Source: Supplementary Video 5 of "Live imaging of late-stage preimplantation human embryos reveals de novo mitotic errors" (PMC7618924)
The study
The authors introduce H2B-mCherry mRNA by electroporation into donated human blastocysts, thawed after being frozen at about 5 days postfertilization, film them by light-sheet microscopy for up to 46 h, and examine how chromosomes behave as cells divide. Mouse embryos are used for comparison.

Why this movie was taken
It gives close-up examples of individual dividing cells in human blastocysts. H2B-mCherry, shown in grey, labels chromatin, so nuclei and chromosomes are bright; cell membranes are not labelled. Labelling is mosaic (not every cell is labelled) and mainly marks trophectoderm, the outer, placenta-fated cells. Title cards introduce the clips; the first reads "Normal cell division Human". Red arrows are the authors' marks. A clock reads hh:mm and may restart with each clip (not confirmed). The paper gives one image volume every 15 min, with 2 µm between slices. A white scale bar is drawn, but its length is not stated for this movie.

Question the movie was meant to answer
How do the labelled chromosomes of single human blastocyst cells move and separate during division, and what nuclei are present afterwards?

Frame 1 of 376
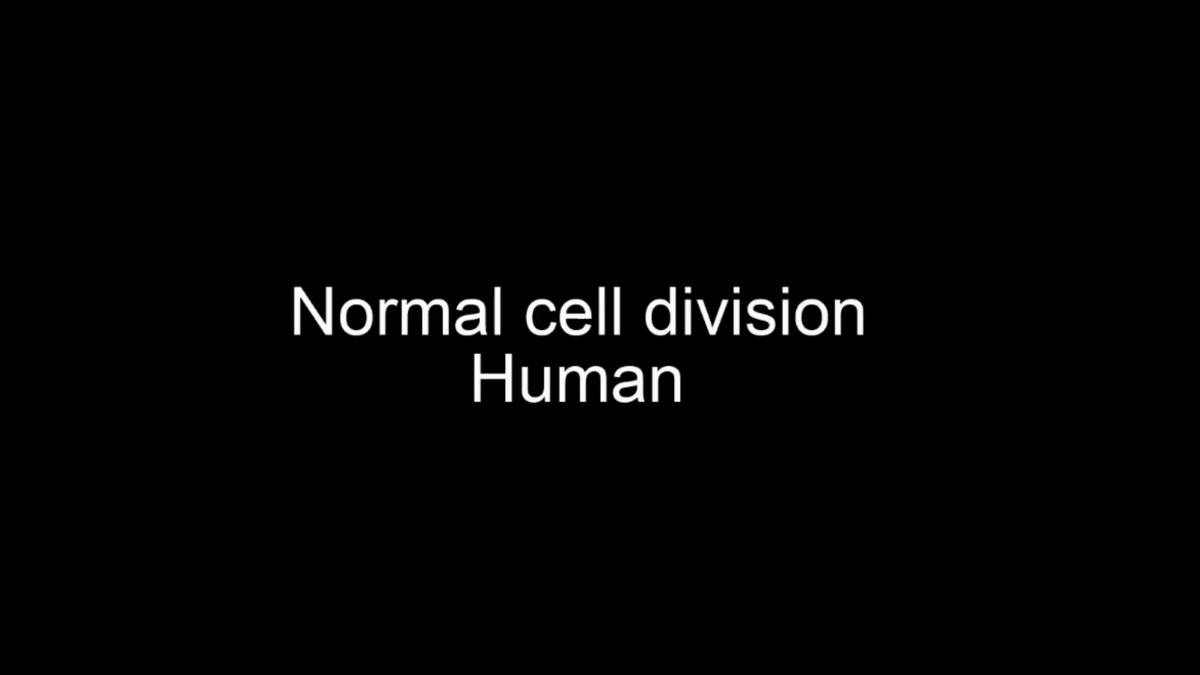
The system is the human blastocyst about five days after fertilization: an outer epithelium of trophectoderm, which will build placenta, encloses a fluid-filled cavity and the inner cell mass. Its cells must multiply while keeping their chromosome number. In mitosis generally, chromatin condenses, spindle microtubules capture the kinetochores and align the chromosomes at the metaphase plate, and the checkpoint holds back separase until all are attached. Cohesin is then cut, sister chromatids move to opposite poles, and a nucleus re-forms around each set. A chromosome that lags or never joins the plate can end up in a micronucleus, and human embryos are known from other work to be often mosaic for aneuploidy.

H2B-mCherry, made from the electroporated mRNA, is built into nucleosomes, so it will report chromatin condensation, alignment, separation and the nuclei left afterwards. It will not show spindle, membranes or cytokinesis directly, and with volumes 15 minutes apart, a brief anaphase could fall largely between time points.

No cell is visible yet; the frame holds only the card "Normal cell division Human". The authors therefore class the coming division as normal, presumably one plate resolving into two clean daughter nuclei, the reference for judging any later errors.

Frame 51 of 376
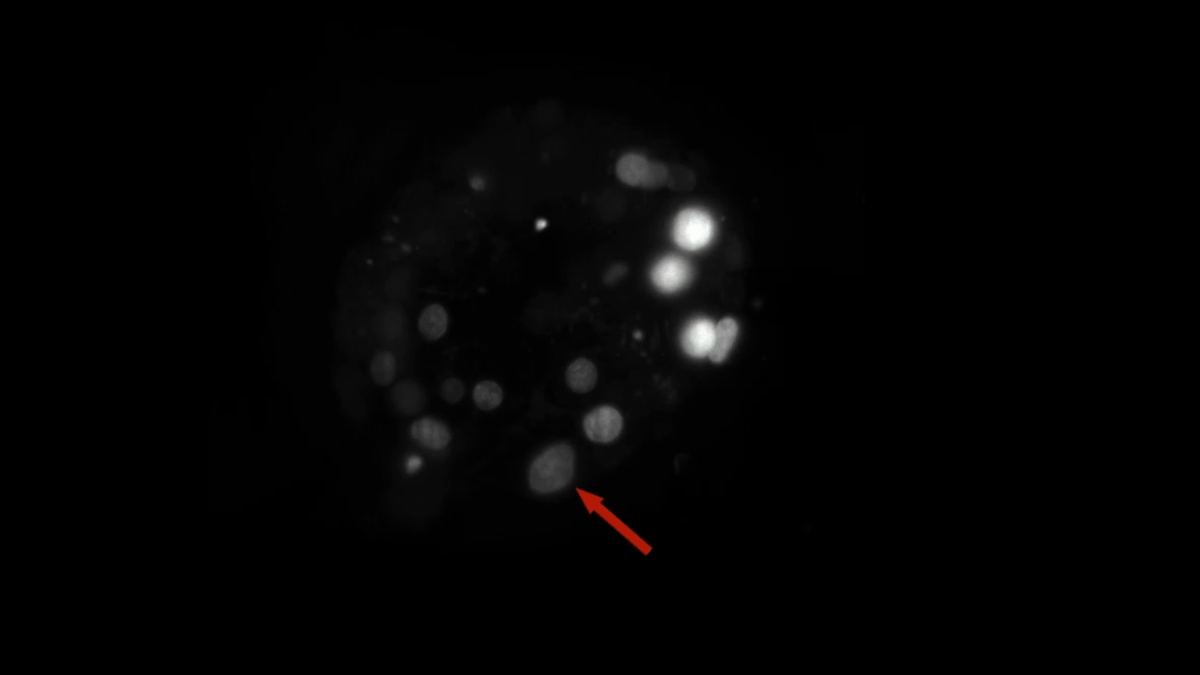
The arrowed cell, which the authors picked as a normal division, still appears to be in interphase. H2B-mCherry fills one smooth-edged oval nucleus with fairly even chromatin, and no separate chromosomes or metaphase plate can be made out. This nucleus is larger than most of its labelled neighbours. It may be in G2, with its DNA already replicated and the nucleus swollen before mitosis, although a nucleus flattened within the trophectoderm could also look broad. Its place at the rim of the labelled group fits trophectoderm, but without a membrane marker that remains probable.

The other distinct nuclei are mostly round or oval and also look interphase, as expected when mitosis takes up a small part of the cycle. Their H2B levels differ greatly, probably because cells took up unequal amounts of mRNA, so brightness between cells says little about DNA content or condensation. A few compact bright bodies, much smaller than nuclei, could be apoptotic fragments, micronuclei or extruded chromatin; one frame cannot tell which.

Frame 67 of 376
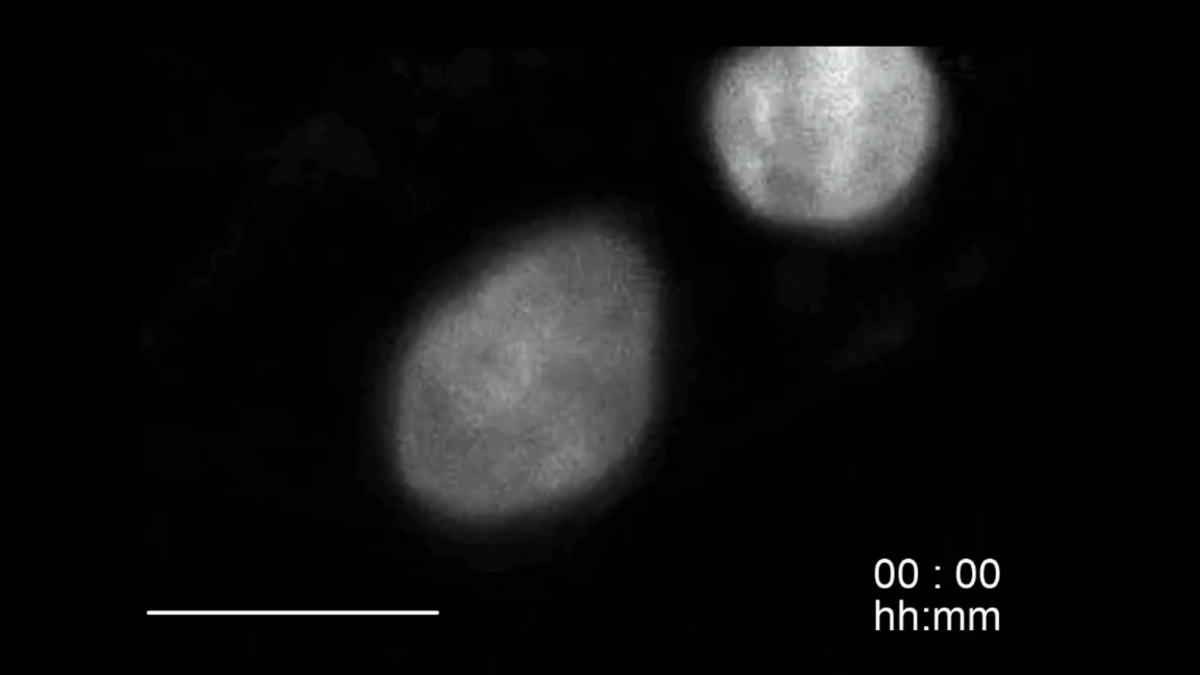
The arrowed cell has not visibly moved on. This is the same egg-shaped nucleus with its rounder neighbour, now magnified as the clip's clock starts at 00:00, so its larger size is not growth. At this scale the cell still looks like interphase: H2B-mCherry spreads through the whole nucleus, ending at a smooth edge, with only faint mottling and no threads or separate chromosomes. The nuclear envelope is therefore probably intact, and any condensation driven by condensin and mitotic kinases has not become visible. Late G2 remains a guess, supported mainly by the authors' choice of this cell as one about to divide.

The neighbour's chromatin is patchier, with brighter bands beside a darker area that could be a nucleolus, where DNA is sparse. Uneven interphase packing would explain this, although light-sheet striping may add to the bands; it is not clear evidence of prophase. No compact H2B-positive body lies against the arrowed nucleus, so there is no sign of a micronucleus before division.

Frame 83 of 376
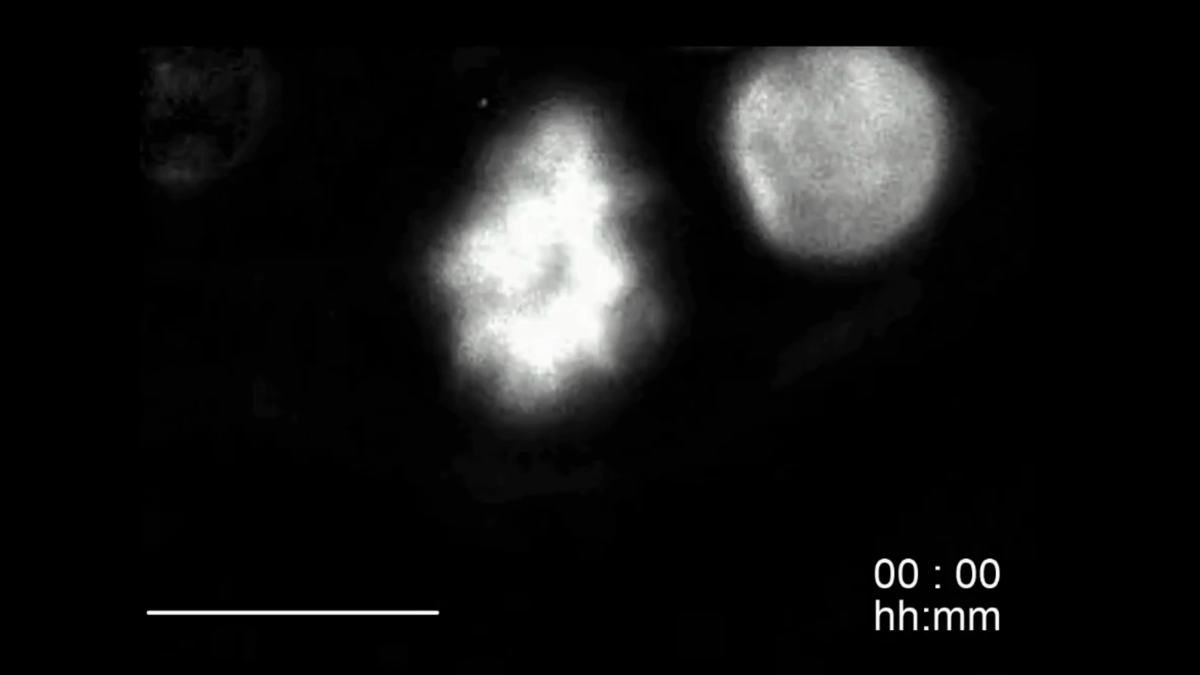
The arrowed cell has entered mitosis, most likely prometaphase. Its chromatin has compacted from an even, smooth-edged nucleus into a smaller, much brighter mass with a lobed outline, as expected when condensin packs the replicated DNA and the nuclear envelope breaks down. The brightness fits the same H2B-mCherry concentrated into less volume rather than new histone, and the neighbour's brightness hardly changes, so this is not a change of display. The lobes are probably clustered chromosomes or their arms, and the dimmer centre suggests the ring that chromosomes often form around a young spindle in other human cells, although saturation hides individual chromosomes.

No straight metaphase plate or separated sets are visible. Fainter chromatin along one flank could be chromosomes not yet gathered in, or out-of-focus arms, and is not evidence of an error at this stage. The earlier late-G2 guess is strengthened. The neighbour stays round and smooth and has lost its bands, so it remains in interphase: entry into mitosis is cell by cell. The caption turns to 00:15 while this same image is held, so condensation from a smooth nucleus to this mass fits within one 15-minute sampling step.

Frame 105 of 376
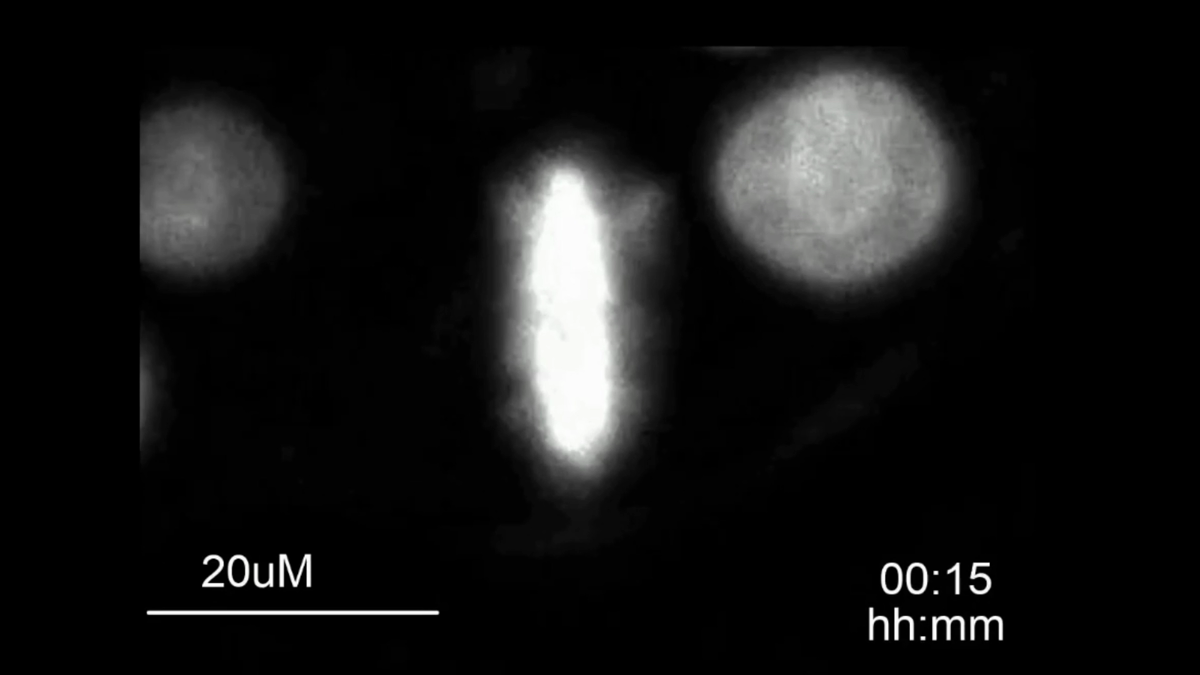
The arrowed cell has brought its chromosomes to the metaphase plate. The lobed prometaphase mass is now one compact, straight bar seen edge-on, roughly 20 µm long if the "20uM" bar means micrometres, with saturation probably exaggerating its size. Kinetochore microtubules and chromosome-arm motors such as kinesins probably gathered the chromosomes here, balancing pull from both poles. The unseen spindle should lie across the bar, so the sister sets should separate sideways from it. Cohesin presumably still holds them, since no gap divides the plate.

Fainter H2B signal beside one end of the plate, facing the round neighbour, could be protruding arms, an unaligned chromosome or out-of-focus light. An unaligned chromosome would normally keep the checkpoint active, so this is not yet an error.

The neighbour remains in interphase. Each new image appears a few frames before its caption changes, so this plate belongs to 00:30 and alignment took no more than one 15-minute step after the lobed mass.

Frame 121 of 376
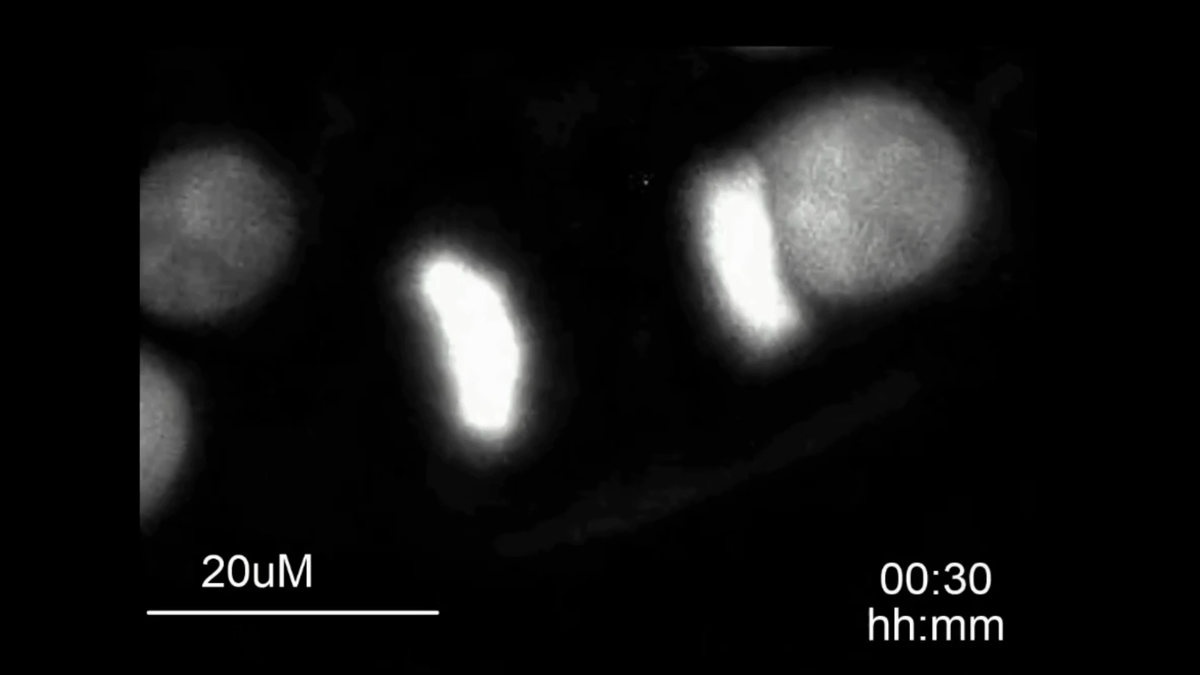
The arrowed cell has passed the checkpoint and separated its chromosomes, and is now in late anaphase or early telophase. Separase has presumably cut cohesin after APC/C activation, and the single plate has become two compact, similar-sized H2B-mCherry sets that moved apart sideways from it, as the inferred spindle axis predicted. They lie about 20 µm apart, so spindle elongation probably added to kinetochore-microtubule shortening. Each set is only about 12 µm long, shorter than the plate, and curves slightly around its pole side, as chromosomes drawn toward a pole tend to do.

No bridge or lagging chromosome is visible between the sets; the tiny speck there is far too small for a chromosome. The faint signal beside the plate has left nothing behind, favouring arms or a chromosome that then aligned, although saturation could hide dim chromatin. Both sets remain condensed, so nuclei have not visibly re-formed. One set now abuts or overlaps the interphase neighbour. Anaphase onset itself fell between volumes.

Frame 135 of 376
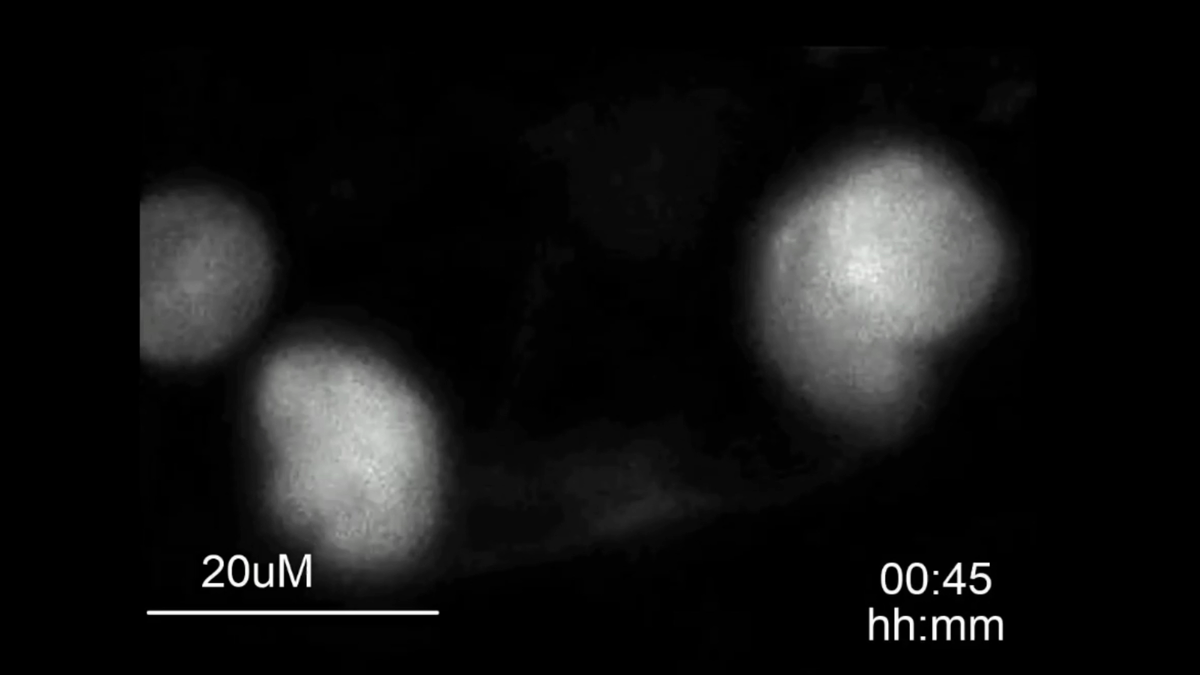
The dividing cell has completed mitotic exit far enough to rebuild its nuclei. The freely visible daughter has turned from a saturated bar into a dimmer, smooth-edged oval about 12 by 16 µm, with H2B-mCherry spread fairly evenly. CDK1 loss and phosphatase activity presumably let the chromatin decondense while an envelope closed around it and nuclear import swelled it. A shallow dent faces away from the sister, possibly a trace of the pole-side curve.

The second daughter most likely forms the lower, left part of the bright two-lobed mass, overlapping the interphase neighbour; the brightest zone is probably both signals adding along the line of view. The daughters now lie roughly 35 µm apart, so the cells have probably moved apart after chromosome separation, although cytokinesis is unseen.

No micronucleus or clear bridge is visible, supporting the "normal" label, but the overlap could hide one. The faint streak between them resembles one already present beside the anaphase sets, so it is probably not chromatin. The change appears to span one 15-minute step, if the captions hold.

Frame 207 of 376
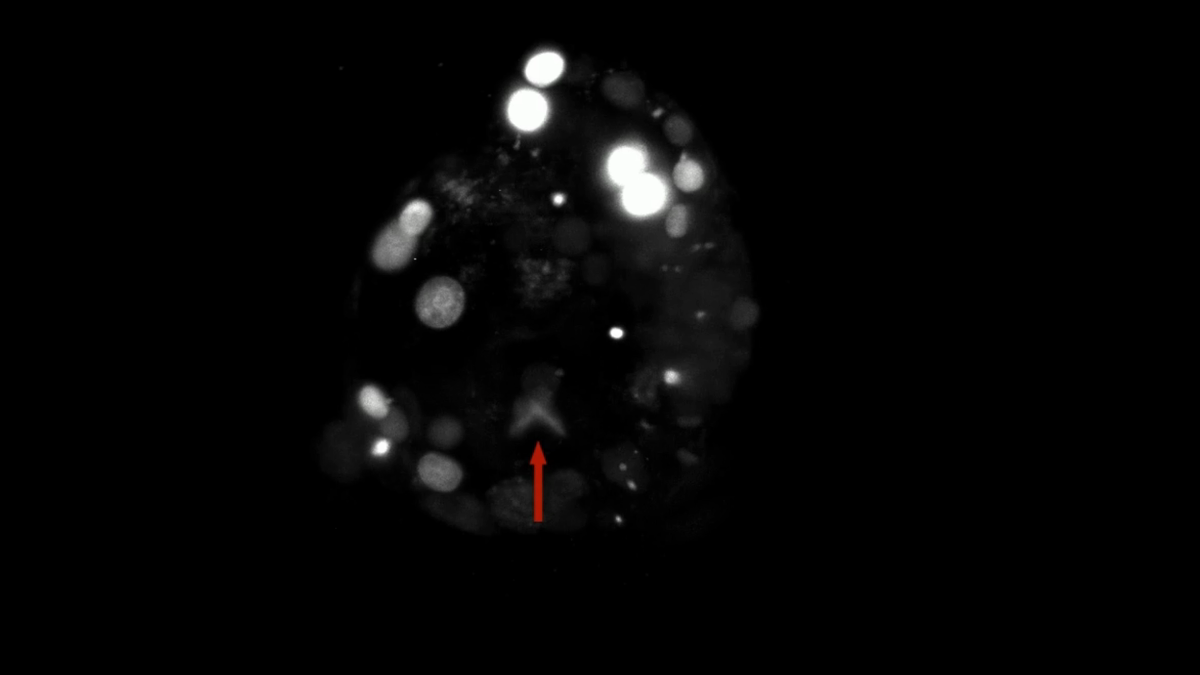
The normal division ends with both daughters apparently back in interphase. The freely visible nucleus has lost its dent and become a dimmer, smooth oval of about the same size, so its chromatin has probably spread further while the envelope settled. No micronucleus appears beside it; its sister still overlaps the interphase neighbour, so that side remains unresolved.

The authors now turn to a division they call multipolar. In this new blastocyst view, the arrowed cell is already in mitosis: its weakly labelled chromatin forms bars meeting at an angle, like an inverted Y, instead of one straight plate. With three spindle poles, chromosomes align between each pair, so three plates join at the centre and each pole probably sits between two arms. Extra centrosomes, a split pole or earlier failed cytokinesis could cause this. The third arm blends into a dim rounded body, perhaps another nucleus, so a bent bipolar plate remains possible from this frame alone. Chromosomes have not visibly separated; a three-way anaphase would probably leave aneuploid nuclei.

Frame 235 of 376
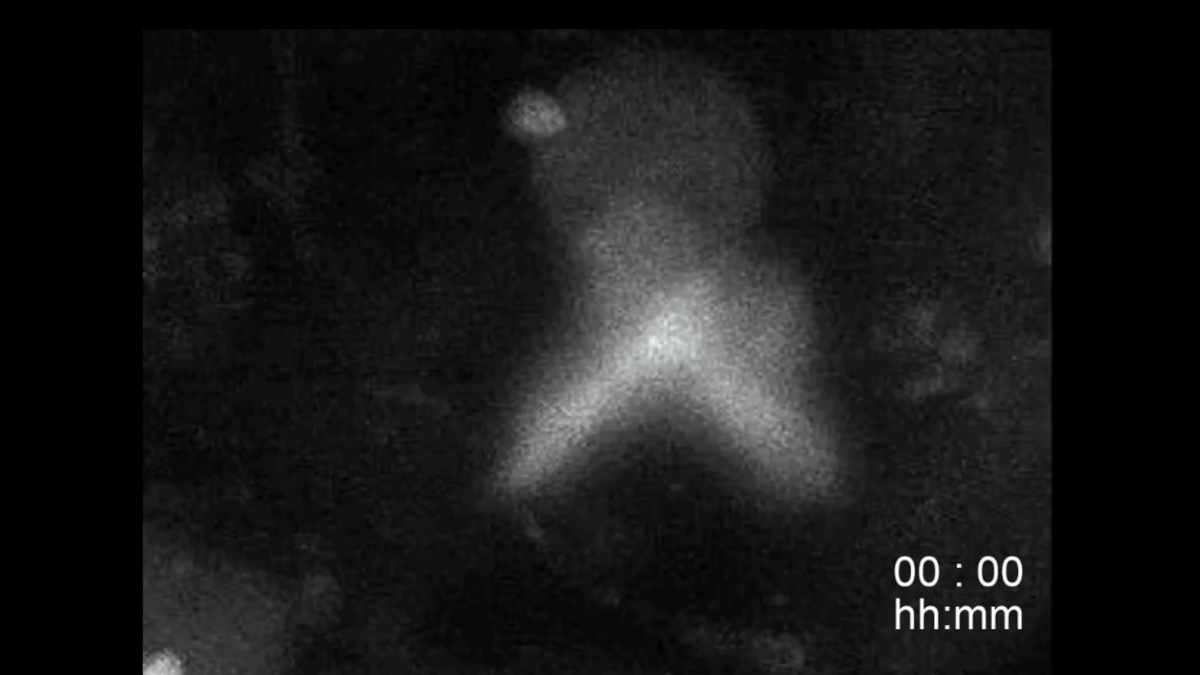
The arrowed cell is held in metaphase with a branched plate, and it has not visibly progressed: this is the same cell enlarged as its clip starts at 00:00. Condensed chromatin forms two sharp arms that meet at the brightest point, where their signals probably add. A broader, dimmer third arm extends from that junction and stands out from the fainter rounded body beyond it, which modestly strengthens the multipolar reading. That arm may be a plate tilted to the view, and haze filling one angle beside it could be chromosomes lying out of focus. The dark wedge between the sharp arms is where one unseen spindle pole would probably sit.

The rounded body is probably a weakly labelled interphase nucleus. A small compact H2B-positive body beside it could be a micronucleus or an apoptotic fragment; its apparent switch of sides fits a mirrored close-up, not movement. No arm has split, so sister chromatids are probably still joined, and kinetochores pulled toward two poles at once could remain uncorrected.

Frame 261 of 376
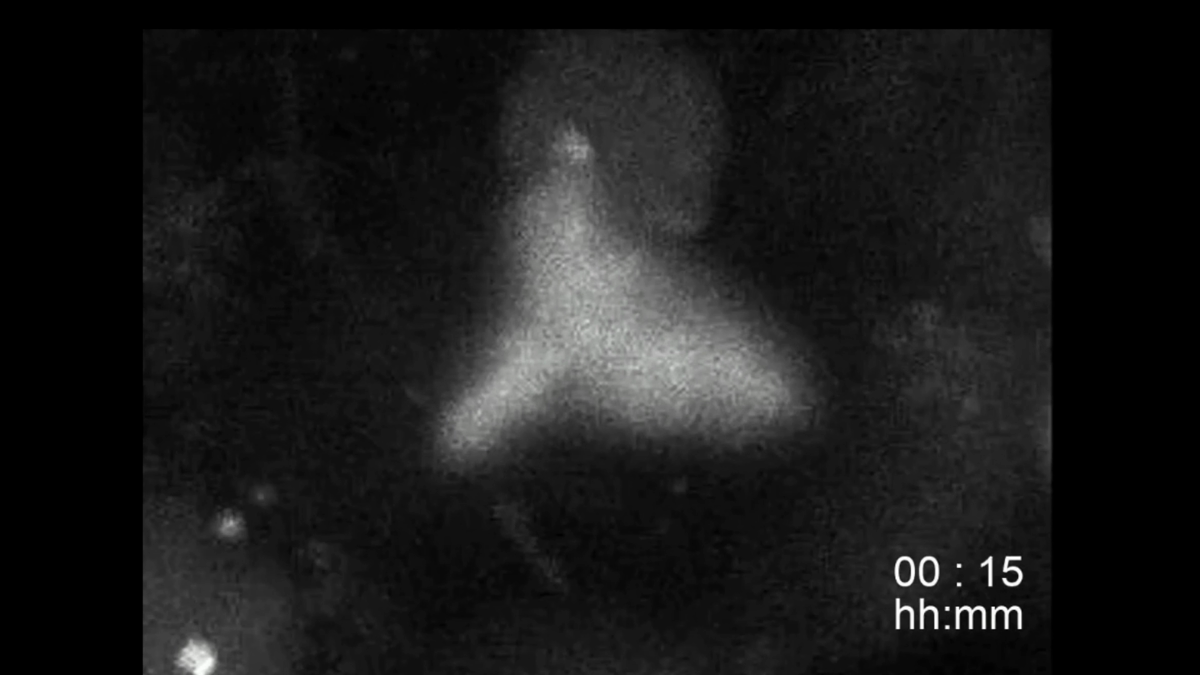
The arrowed cell still holds its chromosomes in a branched metaphase 15 minutes later, and the three-armed form is now much clearer. The formerly dim third arm has become a tapering limb nearly as bright as the others, distinct from the rounded interphase nucleus it overlaps. That makes a merely bent bipolar plate less likely and supports three poles, although H2B-mCherry shows neither spindle nor centrosomes.

The junction is no longer the brightest point and one arm has broadened, so the whole figure has probably rotated or tilted, perhaps as the poles shifted; the broad arm could also hide early chromatid separation. No gap divides any arm, so anaphase is not evident. The checkpoint may still be active, but 15 minutes is too short to call an arrest.

The compact H2B-positive body now lies at the third arm's tip, having shifted relative to the rounded nucleus. This weakens the idea that it is that nucleus's micronucleus; it could be a fragment, an unaligned chromosome or a chance overlap.

